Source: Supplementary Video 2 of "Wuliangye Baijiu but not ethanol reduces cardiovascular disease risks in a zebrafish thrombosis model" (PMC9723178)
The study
The authors set up a thrombosis model in zebrafish embryos using arachidonic acid (AA), a fatty acid that can activate platelets, and use it to compare pretreatment with aspirin, Wuliangye Baijiu (a Chinese distilled liquor) or ethanol.

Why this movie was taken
It is one of five blood-flow videos, one per group (control, AA, AA-aspirin, AA-Wuliangye, AA-ethanol). This is the AA group without any protective pretreatment: at about 3 days post-fertilization, embryos received 30 µM AA for 45 min. The red signal is most likely DsRed in blood cells of the Tg(gata1:DsRed) line; the caption does not name the line. One whole embryo is shown on a dark field, mounted in 1% low-melting agarose, apparently as a recording of the imaging software; the strip of small thumbnails at right (file names AA-1, AA-2 and so on) is not part of the specimen. Playback was slowed to 6 frames per second; real frame interval and scale are not given.

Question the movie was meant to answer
How are blood cells distributed in the embryo, and how do they move, after AA treatment?

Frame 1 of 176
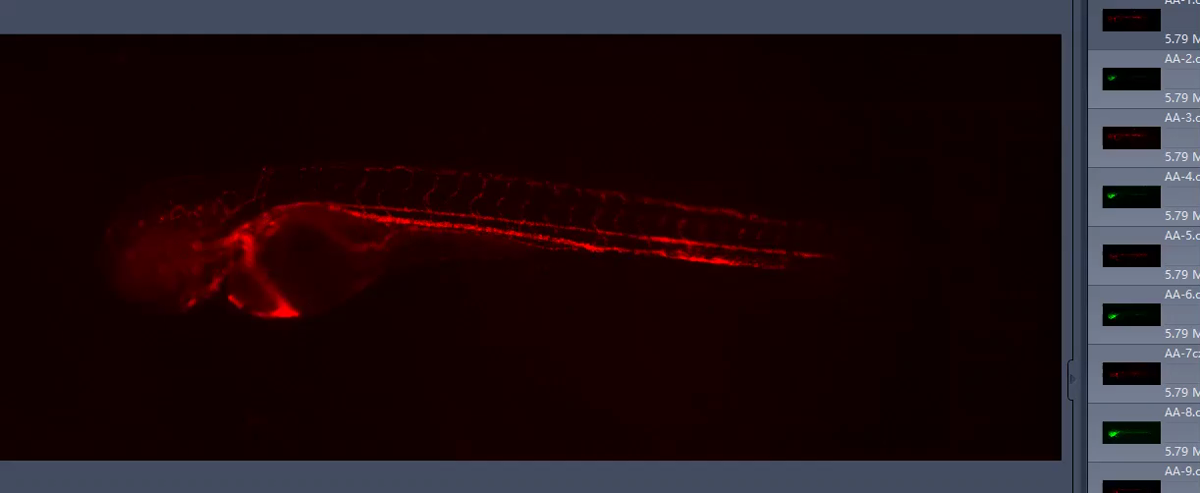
This is the closed circulation of a zebrafish embryo about 3 days old, traced by its own blood cells. If the line is gata1:DsRed, as is likely, the signal comes mainly from erythrocytes, so clots appear only indirectly, as red cells that stall, pile up or go missing downstream. Normally the heart, between head and yolk, drives blood through the gill-arch arteries to the head and into the dorsal aorta. Segmental vessels supply the trunk, and blood returns through the caudal and posterior cardinal veins, then the common cardinal vein over the anterior yolk to the atrium. Arachidonic acid can be converted by cyclooxygenase and thromboxane synthase to thromboxane A2, which activates thrombocytes, the fish counterpart of platelets; the test is whether blood then clots or slows.

After AA, red cells still occupy most vessels but hardly fill the heart. In the study's control embryo the heart chambers are packed with red cells; here the space in front of the common cardinal vein is no brighter than head tissue, with only a thin rim, a short streak and a patch ahead of it. Published AA-treated larvae likewise have fewer red cells in the heart and more in the tail (PMC10198549). The cells crowd instead in the axial vessels, the common cardinal vein and a wedge at its ventral end, probably the heart's venous inlet. Whether they are stalled needs motion. All vessels break along one straight line past mid-trunk, probably an image join, so the tail must be judged separately.

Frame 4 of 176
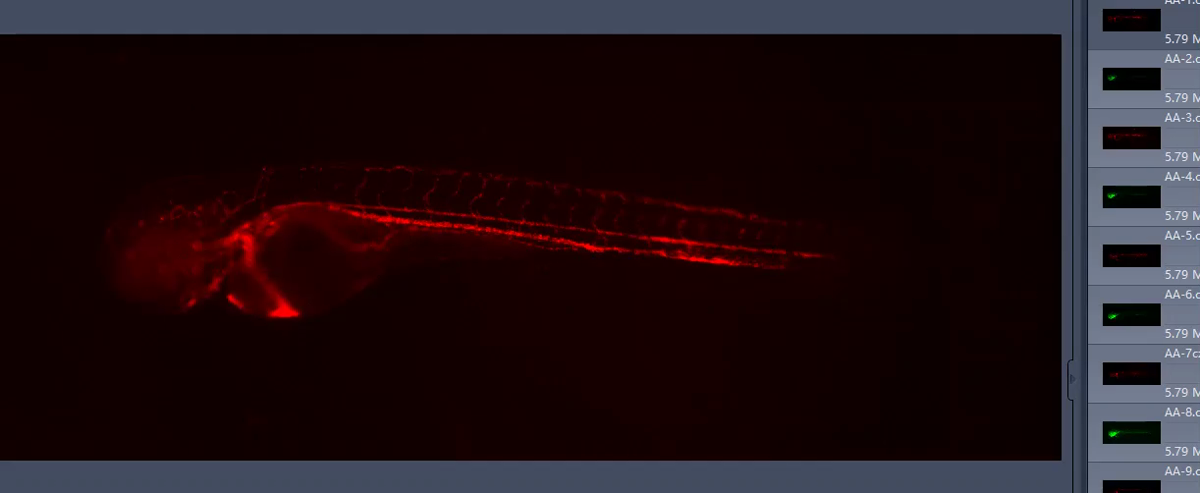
The heart is probably contracting and pushing a few red cells forward from its venous inlet. The thin tongue that ran forward from the wedge along the ventral margin is gone, leaving the wedge compact, and at the same time the short streak ahead of it becomes longer and brighter. A loss behind matched by a gain in front fits cells passing from the inlet into the next part of the heart, although a chamber wall squeezing the cells already in the streak would look similar. Either way, not all of the inlet's cells are locked in a rigid clot.

The trunk shows no obvious change: red cells in the aorta, posterior cardinal vein and segmental vessels keep nearly the same pattern. In the study's control embryo, venous cells shift visibly from one camera image to the next, so flow here is already likely to be very slow, though one step cannot separate slow flow from stasis. The tail beyond the join in the image cannot be used, because nothing there changes at all, and this is probably a still picture.

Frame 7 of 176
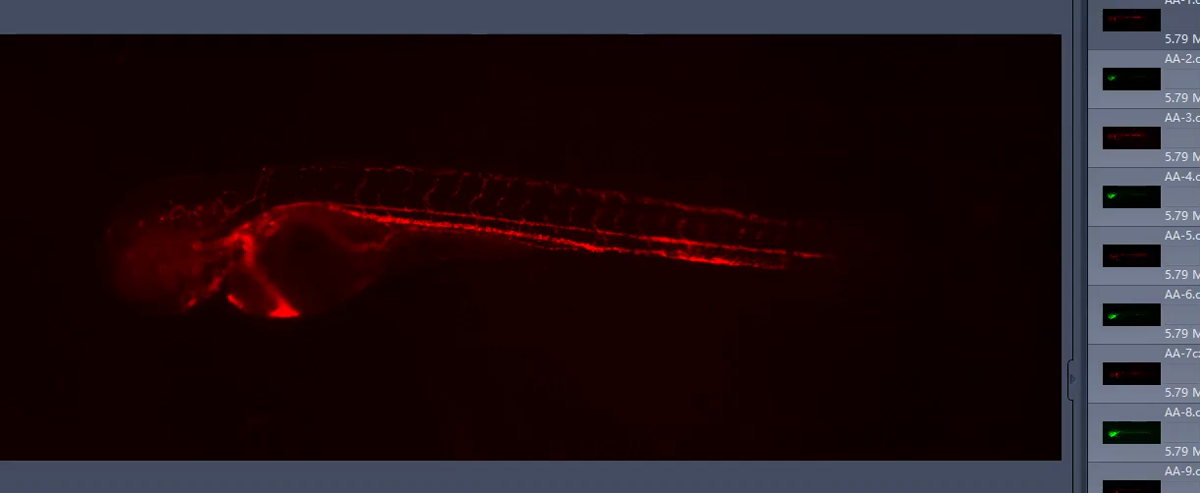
The circulation shows no change over this interval because the recording almost certainly holds a single camera image: the pattern of red cells in the dorsal aorta, posterior cardinal vein and segmental vessels, the compact wedge at the heart's inlet and the lengthened streak ahead of it are all the same. The heart is caught in the same emptied phase as before.

This stillness says nothing about the blood. It neither shows stalled cells nor supports clotting after AA. The useful test is whether cells in the trunk shift the next time the inlet changes shape. The tail cannot serve, since it probably is not refreshed at all.

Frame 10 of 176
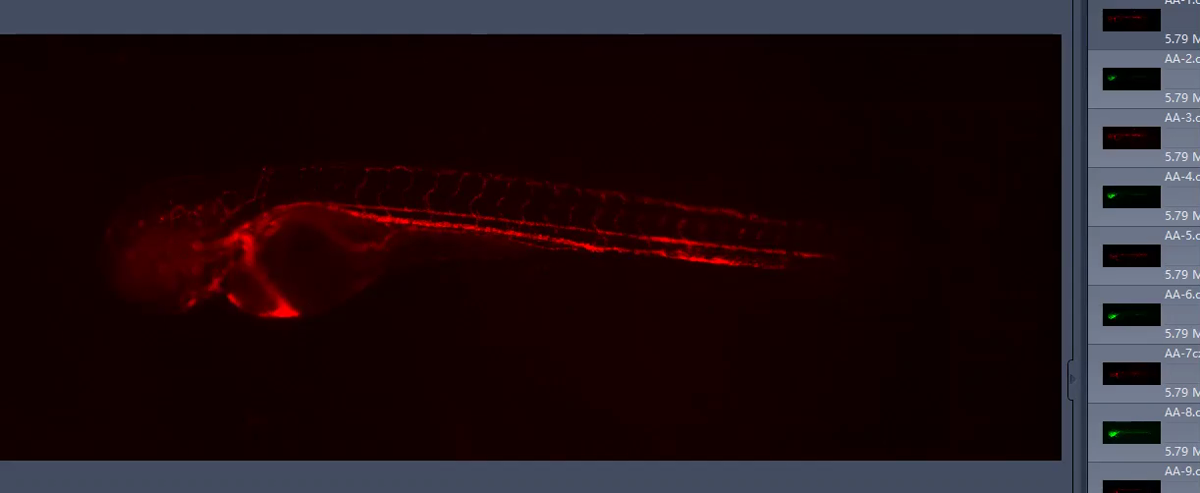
The heart is refilling its inlet while blood in the trunk creeps. Red cells have again pushed a thin tongue forward from the wedge along the ventral margin, and the streak ahead of it has shortened and dimmed, the reverse of the earlier emptying. Nearer the head, the patch in the presumed outflow region is broader and more angular, which fits a chamber or vessel changing shape. The inlet therefore works in cycles.

This is the test set earlier, since a new camera image has arrived. The segmental and dorsal vessels keep the same spots and gaps to the eye. In the posterior cardinal vein, however, the row of cells and gaps has edged headward, by only a few percent of the spacing between neighbouring segmental vessels. That is the normal direction of venous return, at a tiny fraction of the control embryo's pace. Blood here is very slow, so far without evidence that it is blocked. Obstruction by thrombocytes or weak cardiac output could both cause this.

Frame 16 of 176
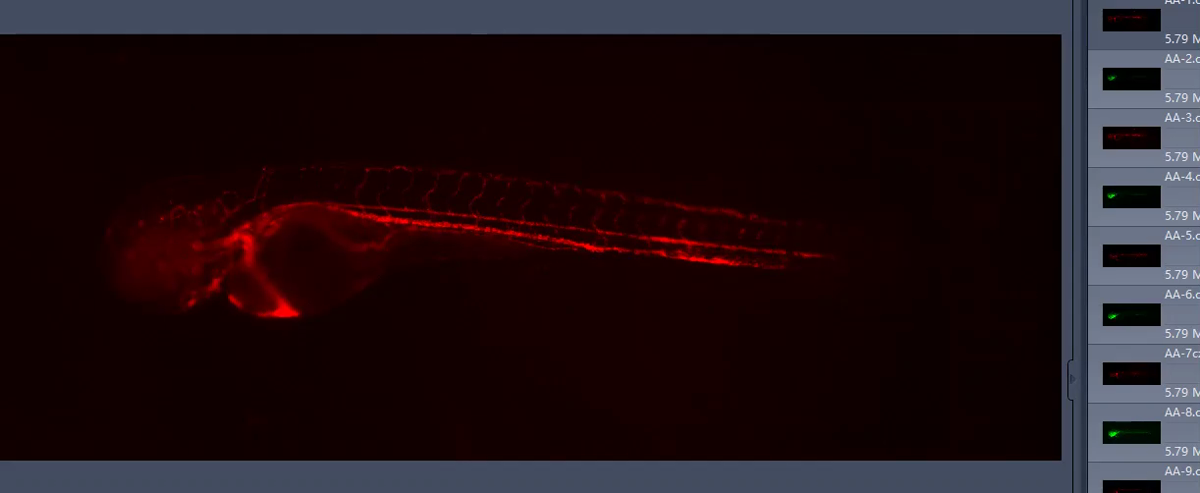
The heart is still filling its inlet, and the trunk's blood creeps on. The tongue of red cells ahead of the wedge is slightly longer and the streak in front of it slightly dimmer, as expected late in filling, before the next contraction. In the presumed outflow region the angular patch has become narrower, a change too small to show blood being ejected.

Red cells in the anterior segmental and dorsal vessels keep their spots and gaps, and those in the posterior cardinal vein have again edged headward by only about two percent of the spacing between segmental vessels. Six frames are too few for such slow blood to move visibly, so the unchanged segmental pattern should be read as very slow flow and not as stasis. A heart that passes only a few cells per beat would give the trunk little driving pressure, so slow cells need not mark local clots. Arachidonic acid could act through thrombocytes, the heart or both, and red-cell signal alone cannot separate these.

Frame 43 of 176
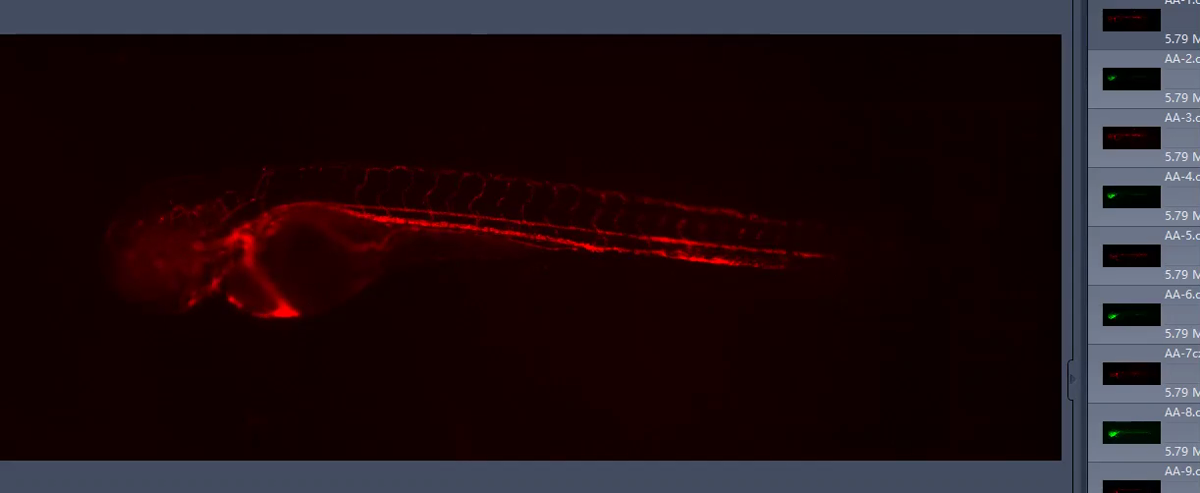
The heart keeps beating and the trunk's blood turns out to be moving, slowly and in the normal directions. At the inlet the tongue of red cells is lost and regrown twice over this interval. In one of these losses a faint strand stays attached to the streak ahead while the wedge is already compact, so the front cells probably break away forward and do not slip back. The wedge's dense core persists, fed by the common cardinal vein.

In the posterior cardinal vein the whole row of cells and gaps has shifted headward by about a tenth of the spacing between segmental vessels. Cells in the mid-trunk aorta have drifted tailward, less certainly measured. The beading in segmental vessels also changes, as a few cells climb or descend along them. Slow circulation therefore continues with no local pile-up, and no vessel empties or fills progressively. Thrombocyte obstruction elsewhere and weak cardiac output could both slow it this way.

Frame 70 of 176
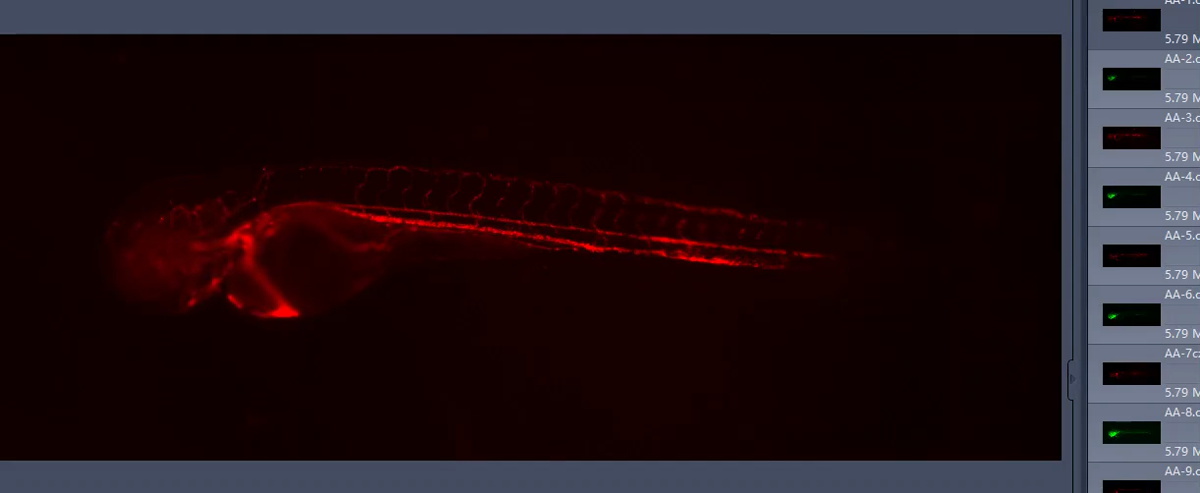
The heart drives a few red cells forward at each beat, and one beat in this interval shows it directly. The tongue first reaches forward from the wedge. Its front then separates as a thin strand joined to the streak ahead, with a dark gap opening beside the compact wedge. The streak next brightens as the strand disappears. This order fits ejection toward the next chamber better than cells rocking back into the vein. The amount moved is tiny beside the dense wedge, which stays full.

The trunk's blood keeps creeping: the posterior cardinal vein's cells and gaps move headward by roughly another tenth of a segmental spacing, while its overall filling is unchanged. Its slightly broken look in mid-trunk comes from these drifting gaps. Cells also edge along the segmental vessels. A bright spot behind the head persists, but the control embryo has a similar one there, so it is no sign of an AA clot. Very slow flow without progressive blockage fits best.

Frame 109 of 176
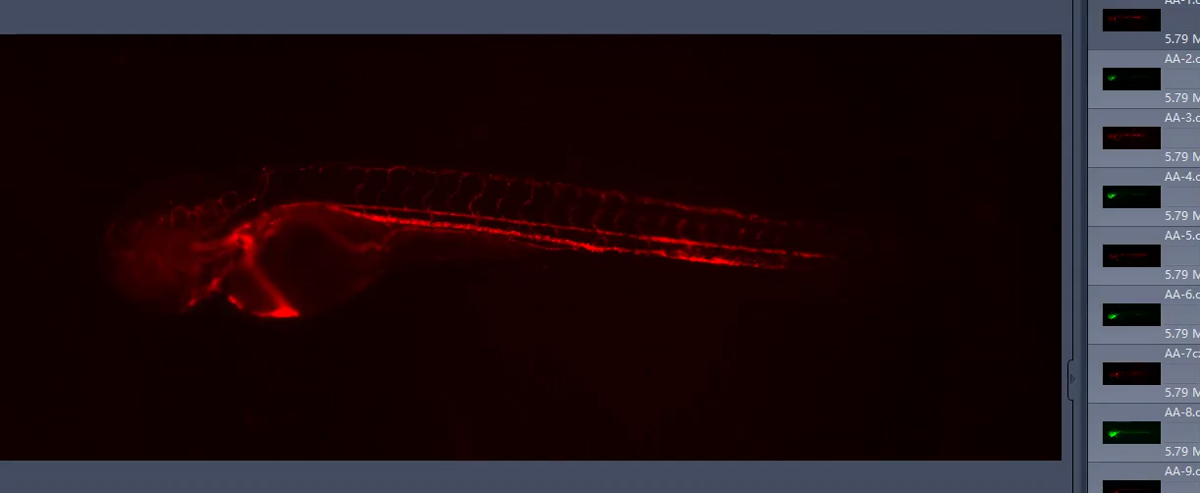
The heart continues to pass small groups of red cells forward while the trunk's blood creeps. The inlet's tongue is lost and regrown three times. At one loss the tongue's front is again seen as a separate strand reaching the streak, with the wedge already drawn in behind it. The streak then brightens as the tongue starts to rebuild over several images. Brief ejection alternating with slower filling from the common cardinal vein explains this. The wedge's core never empties, so each beat moves only the front edge of the pool.

Over this longer interval the creep is plain. The posterior cardinal vein's pattern has moved headward by about a fifth of the spacing between segmental vessels toward its front end, and less farther back, as expected when segmental veins add blood along the way. The altered beading of segmental vessels reflects cells moving along them. Blood in the trunk is therefore moving, not stagnant. No pile-up grows and no vessel empties, leaving thrombocyte obstruction possible but undemonstrated.

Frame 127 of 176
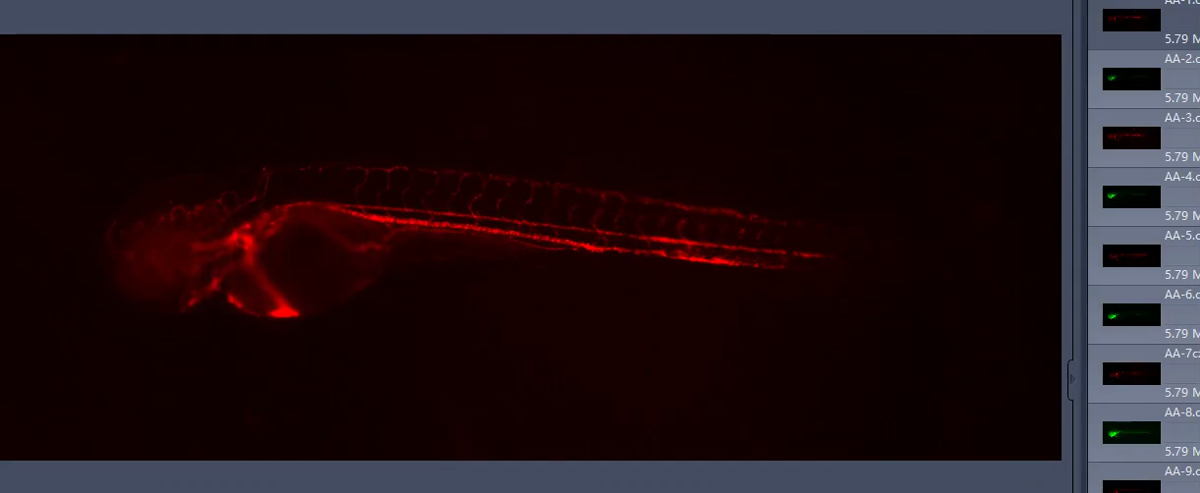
The heart passes red cells forward twice in this interval, and the current frame catches one passage. First the tongue strings out from the wedge until it almost meets the streak ahead; it is then lost as the streak brightens. The tongue rebuilds. In the current frame its front has broken away, as a thin strand attached to the streak and separated by a dark gap from the compact wedge. The strand therefore marks cells leaving the inlet, not cells refilling it. Streak and inlet probably lie along one blood path through a heart that holds very few cells, in contrast to the control's packed chambers.

The strand is so sparse that each beat moves little blood, which fits the low flow elsewhere. In the posterior cardinal vein, cells creep headward by somewhat less than a tenth of a segmental spacing, and some aortic cells drift tailward. The beat thus keeps blood moving, only very slowly, and no new blockage appears.

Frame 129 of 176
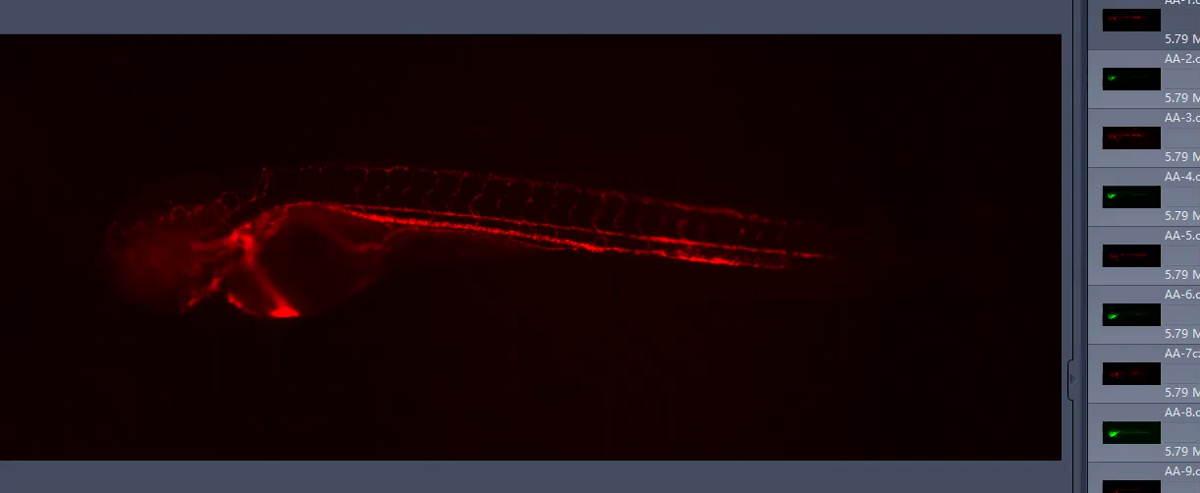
The heart's blood has not moved, because these two frames almost certainly show one and the same camera image. Red cells that left the venous inlet still hang as a thin strand from the forward streak, with a dark gap between them and the compact wedge, so the heart is still shown in its emptying phase. The slightly taller patch and brighter streak tip come from the video's recoding and do not mean that cells shifted.

The head vessels, segmental vessels and trunk vessels are likewise the same picture. This interval adds nothing for or against slow flow or clotting after AA.

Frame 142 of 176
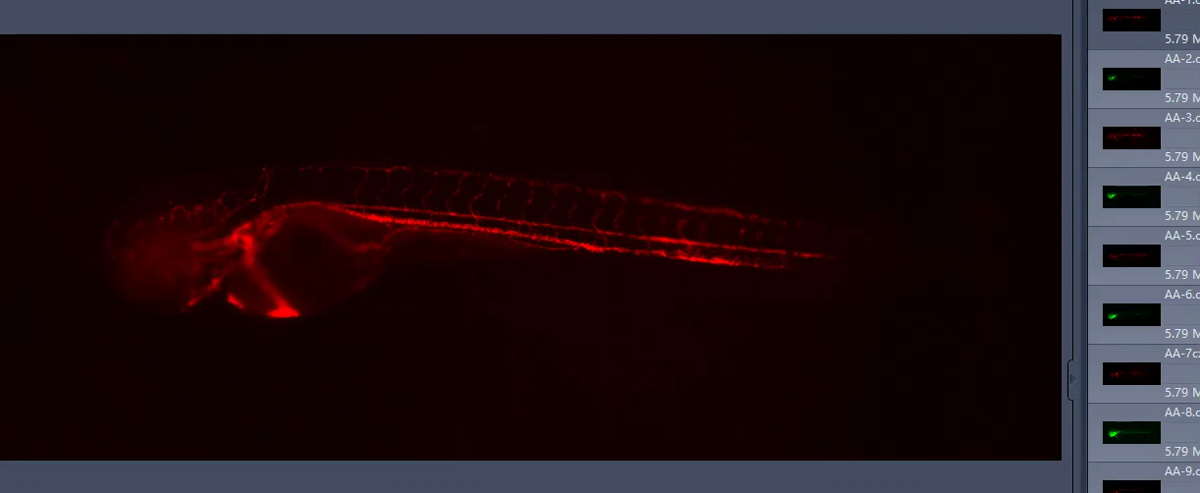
The heart completes another cycle, and the current frame catches it just emptied. The strand of red cells that hung from the forward streak has gone. A new tongue has grown from the wedge, thickened, and then been lost within one image, leaving the wedge compact and a clear dark gap before the streak. As that tongue is lost, the streak becomes longer and brighter than it was just before, again as if cells had passed into it. It looks shorter than at the start of the interval only because the strand is no longer attached.

The streak never disappears, so some of its cells are retained or replaced at each beat; a lodged clump is possible but not shown. In the posterior cardinal vein the cells creep headward by about six percent of the spacing between segmental vessels. The common cardinal vein stays filled. Continued beating therefore moves the trunk's blood very slowly, without clearing it, and no new blockage appears.

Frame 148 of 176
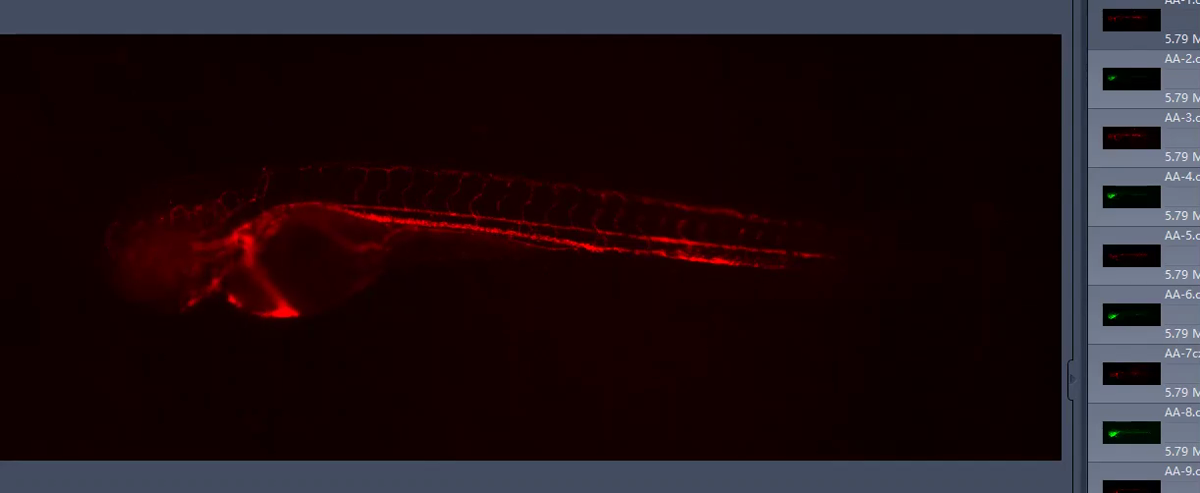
The heart's venous inlet is refilling after the emptying caught in the last note. Red cells spread forward from the compact wedge in steps, first as a short, faint tip and then as a longer, tapering tongue along the ventral margin. The streak ahead, long and bright just after emptying, shortens and dims again as the tongue grows. A gradual advance after a sudden loss fits slow filling between brief contractions. The tongue grows without the wedge visibly shrinking or the common cardinal vein thinning, so returning blood is probably supplying it. The wedge is so bright, however, that a modest loss of cells from it would not show.

A gap still separates tongue and streak. In the posterior cardinal vein, the row of cells has edged headward by about three percent of a segmental spacing, and the segmental vessels look unchanged to the eye, as expected for such slow flow over six frames. This fits sluggish circulation, without identifying clots as its cause.

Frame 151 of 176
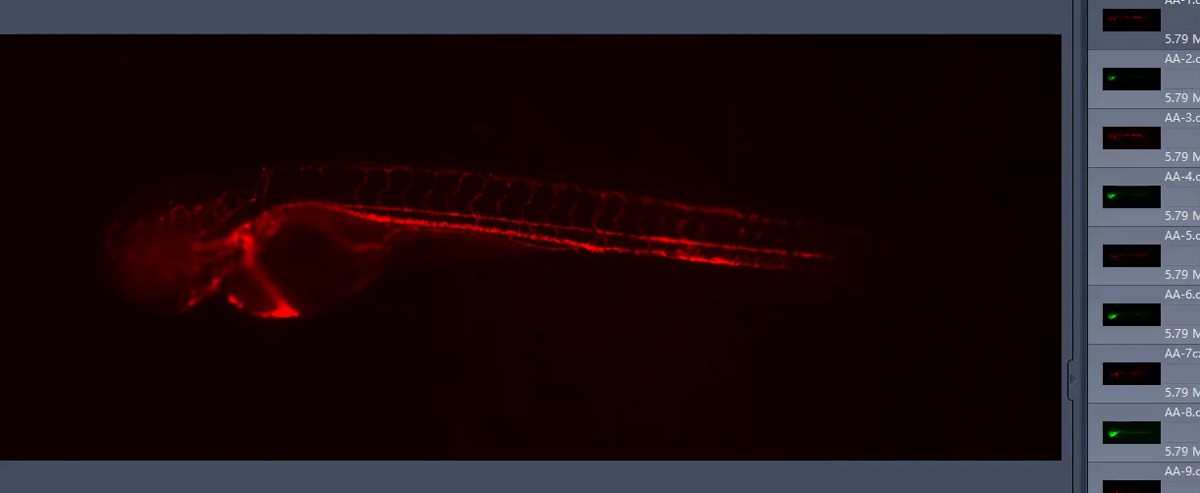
The heart's venous inlet is still filling, with little further advance. The tongue of red cells ahead of the wedge reaches about as far along the ventral margin as before, but is slightly denser, so returning cells are probably packing in behind its tip. A dark gap still separates it from the forward streak. Recent beats have been about twelve to fifteen frames apart, so these three frames most likely belong to one filling phase and not to two different beats.

The streak and the patch in the presumed outflow region keep their places, so no ejection is visible. Red cells in the posterior cardinal vein shift by only about one percent of a segmental spacing, too little to see, and the segmental vessels keep their pattern. This short interval is consistent with sluggish flow and gives no new evidence for or against clotting after AA.

